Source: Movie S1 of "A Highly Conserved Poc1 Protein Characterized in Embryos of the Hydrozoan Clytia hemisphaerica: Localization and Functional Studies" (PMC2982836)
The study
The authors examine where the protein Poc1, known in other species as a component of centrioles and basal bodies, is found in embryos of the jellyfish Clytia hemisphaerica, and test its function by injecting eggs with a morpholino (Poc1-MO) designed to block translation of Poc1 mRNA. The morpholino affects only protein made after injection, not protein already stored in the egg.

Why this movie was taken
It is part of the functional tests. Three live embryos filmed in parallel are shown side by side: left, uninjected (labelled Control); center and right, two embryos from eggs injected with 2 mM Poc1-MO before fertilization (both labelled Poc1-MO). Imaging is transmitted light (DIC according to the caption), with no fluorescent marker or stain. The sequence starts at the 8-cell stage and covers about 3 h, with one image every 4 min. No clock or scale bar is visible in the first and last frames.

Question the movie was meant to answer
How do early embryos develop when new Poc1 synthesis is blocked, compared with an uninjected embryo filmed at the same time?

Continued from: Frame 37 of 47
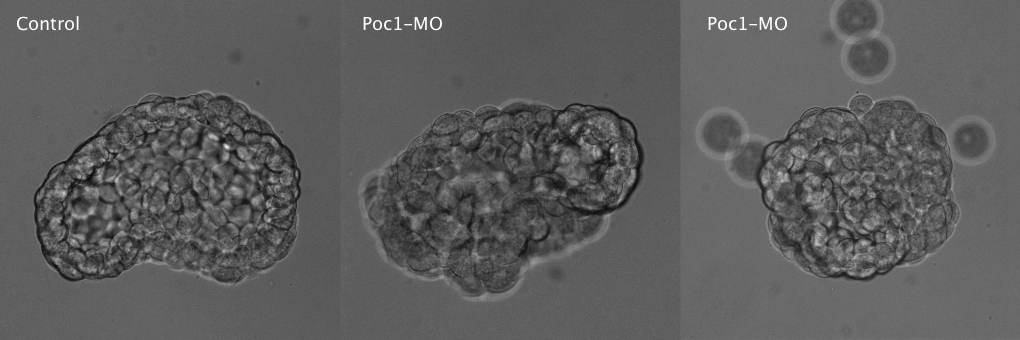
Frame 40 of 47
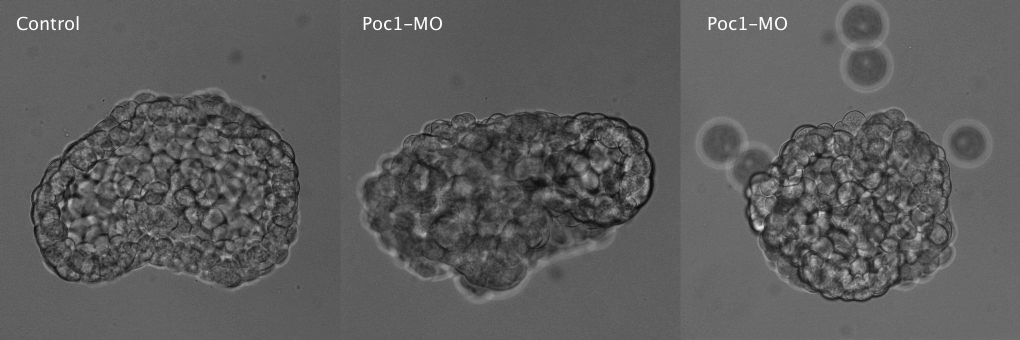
The right Poc1-MO embryo carries out most of its visible 256-to-512-cell round, confirming the start suggested last time. Small rounded cells become clear first across its centre and lower half, while its upper flank stays smooth and faintly bordered for 8 minutes; that flank then turns lobed in the last 4. This spread over about 12 minutes suggests that synchrony within the embryo is loosening. A group of cells bulges from one side, probably pushed out as neighbours round up, and the upper notch becomes shallower, with its small round cell still in place. The separated outer cells do not divide with it.

The central embryo lengthens and its upper outline flattens. Small bumps replace much of its broad-celled flank, so it is probably dividing too. Its lower-margin bulge loses the cleft that had divided it and looks smooth, but it is wider than a 16-cell-stage blastomere of this embryo, so it must be a group of cells.

The control keeps its continuous outer layer, whose upper cells bulge late, perhaps rounding for mitosis. It is thus entering this round after the right embryo, so blocked Poc1 synthesis has not slowed the cycle of most cells there.

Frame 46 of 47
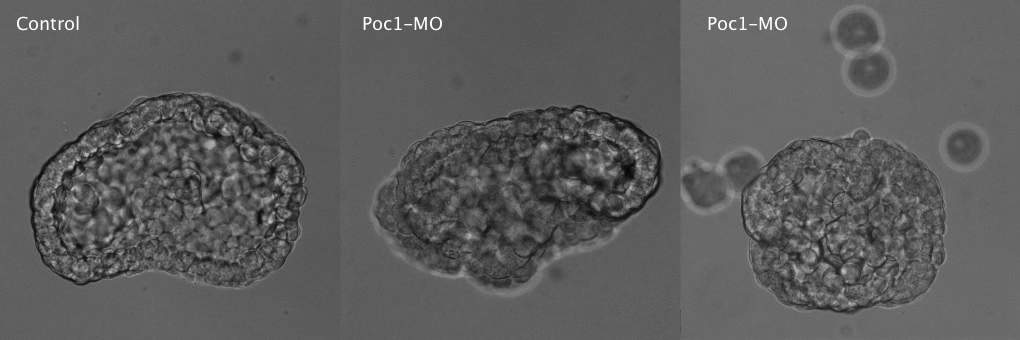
The embryos complete their visible 256-to-512-cell cuts and move toward smooth blastulae. The control divides mainly in the first 16 minutes, with small lobes clearest at one end. Its cells then align into an even band with a smooth outer edge, a single layer around the blastocoel. Spreading adhesion and cortical tension probably drive this, perhaps with apical-basal polarity.

The right Poc1-MO embryo, having divided first, draws its bulging flank into a rounder outline. Its surface cells flatten together while rounded cells remain visible inside, bordered by angular spaces. In Clytia the blastocoel opens at the 16-32-cell stage (PMC12221298), so these are probably blastocoel spaces with loosely attached cells in or around them. Its small notch cell stays outside the layer. One of the separated outer cells turns lumpy and distorted in the last 8 minutes, perhaps dividing late or dying; the others stay round.

The central embryo follows: its crowded end turns lobed, then forms a control-like band in the last 4-8 minutes. The bulge at its lower margin flattens. Blocking new Poc1 synthesis thus has not visibly prevented cleavage or packing of most cells; subtler centriole defects, or later effects on cilia, remain untested here.

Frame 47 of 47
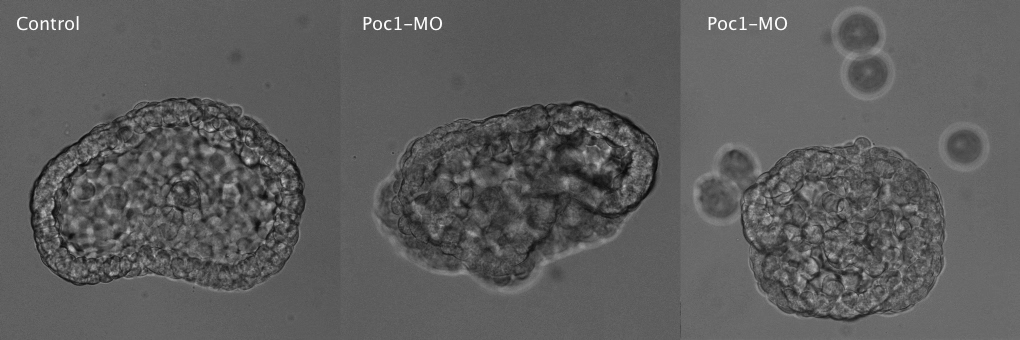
The outer cells continue to organize into an epithelium, most clearly at the central Poc1-MO embryo's crowded end. There the layer's inner edge sharpens within 4 minutes, so it reads as a continuous band around a dark interior, probably blastocoel, as cells align and lengthen from outside to inside. A crease at the base of this end also becomes more distinct, although slight rolling could contribute. The rest of this embryo remains thicker and less ordered.

The control's band looks more even around nearly its whole margin, and its central fold has given way to a round profile, probably because cells shifted. In the right embryo, rounded cells lie within a thin outer layer, and a notch deepens along one side; early mitotic rounding or a small roll would both fit. Beside it, the two loose cells on one flank swing round each other and look mottled, while the other three remain smooth and round.

The movie therefore ends before full epithelialization, which in Clytia comes at mid-blastula (PMC12221298). Most cells in both injected embryos have cleaved and joined a layer, despite loose or late cells. That fits adequate stored Poc1, but does not show Poc1 is dispensable.

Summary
Early *Clytia* embryos divide stored egg cytoplasm into ever smaller cells, using maternal supplies, then join those cells into a single layer around a blastocoel. All three embryos went through about six near-synchronous rounds from the 8-cell stage. Furrowing was visible at about 12–24, 32–44, 60–76, 84–104, 116–132 and 148–172 min, so the rounds grew further apart, from about 24 to over 30 min; stage numbers are estimates, because deep cells could not be counted. Folds formed on inward faces while outer margins stayed smooth, fitting one-sided furrowing. Furrowing alternated with quiet periods in which neighbours broadened their contacts.

The right Poc1-MO embryo often led, and began the sixth round about 12–16 min before the control. A few of its outer cells fell behind from about 40 min and ended up outside the embryo. By about 144 min the control had a continuous outer layer, which became an even band by 180–184 min. The central injected embryo formed a comparable band at one end only, and the right one ended as a compact mass with a thin rim and rounded inner cells. Spreading adhesion and cortical tension probably drive this rounding.

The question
The movie answers this partly. Most cells clearly do not need new Poc1 for early cleavage: both injected embryos kept pace with the control, and the right one was ahead of it even in the sixth round. Stored protein is the likely reason. In human cells lacking both POC1 forms, few spindles are properly bipolar (PMC11564547), so a real absence should have been visible. What differs is a minority of cells. In the right embryo some outer cells ran one or two divisions late and did not adhere, and the central embryo had several late-dividing cells. The control also had a late outer cell, but kept all its visible cells in the layer. At the end the injected embryos look less epithelial (frame 47), although view and focus differ, and full epithelialization comes later than this in *Clytia* (PMC12221298). In the companion Movie S2, another injected blastula has a complete outer layer with many loose round cells inside, and its caption reports delayed gastrulation. The present movie therefore supports late or poorly adherent cells, not a general slowing of the cycle. Injection damage and only two injected embryos leave the cause open; no control-morpholino embryo is shown, and centrioles are unlabelled.

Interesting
1. Five loose round cells lie beside the right embryo at the end. Four came from two large marginal cells, each about 32-cell-stage size, that divided once, at about 92–96 and 112–116 min; the fifth is the barely attached cell. One of the two lineages had already missed the 16-to-32-cell round. After that they kept about 64-cell-stage size for over an hour, apart from one that became distorted near the end. I am fairly sure they are cells from this embryo, and unsure that Poc1 loss is responsible. Tracking with membrane, DNA and centriole labels, plus control morpholino and Poc1 rescue, would test this.

2. The central embryo's crowded end formed a band before the rest did. Small cell size or local cell number might trigger polarity. Confidence is low, because viewing angle matters. Three-dimensional imaging of junction and apical markers, with cleavage slowed locally, would test it.

3. The bent, loose control became a smooth, though still slightly concave, blastula without first having regular cell positions. Packing may therefore correct irregular cleavage shapes. I am fairly confident of the smoothing, less of its mechanism; blocking myosin or adhesion after cleavage would separate their roles.

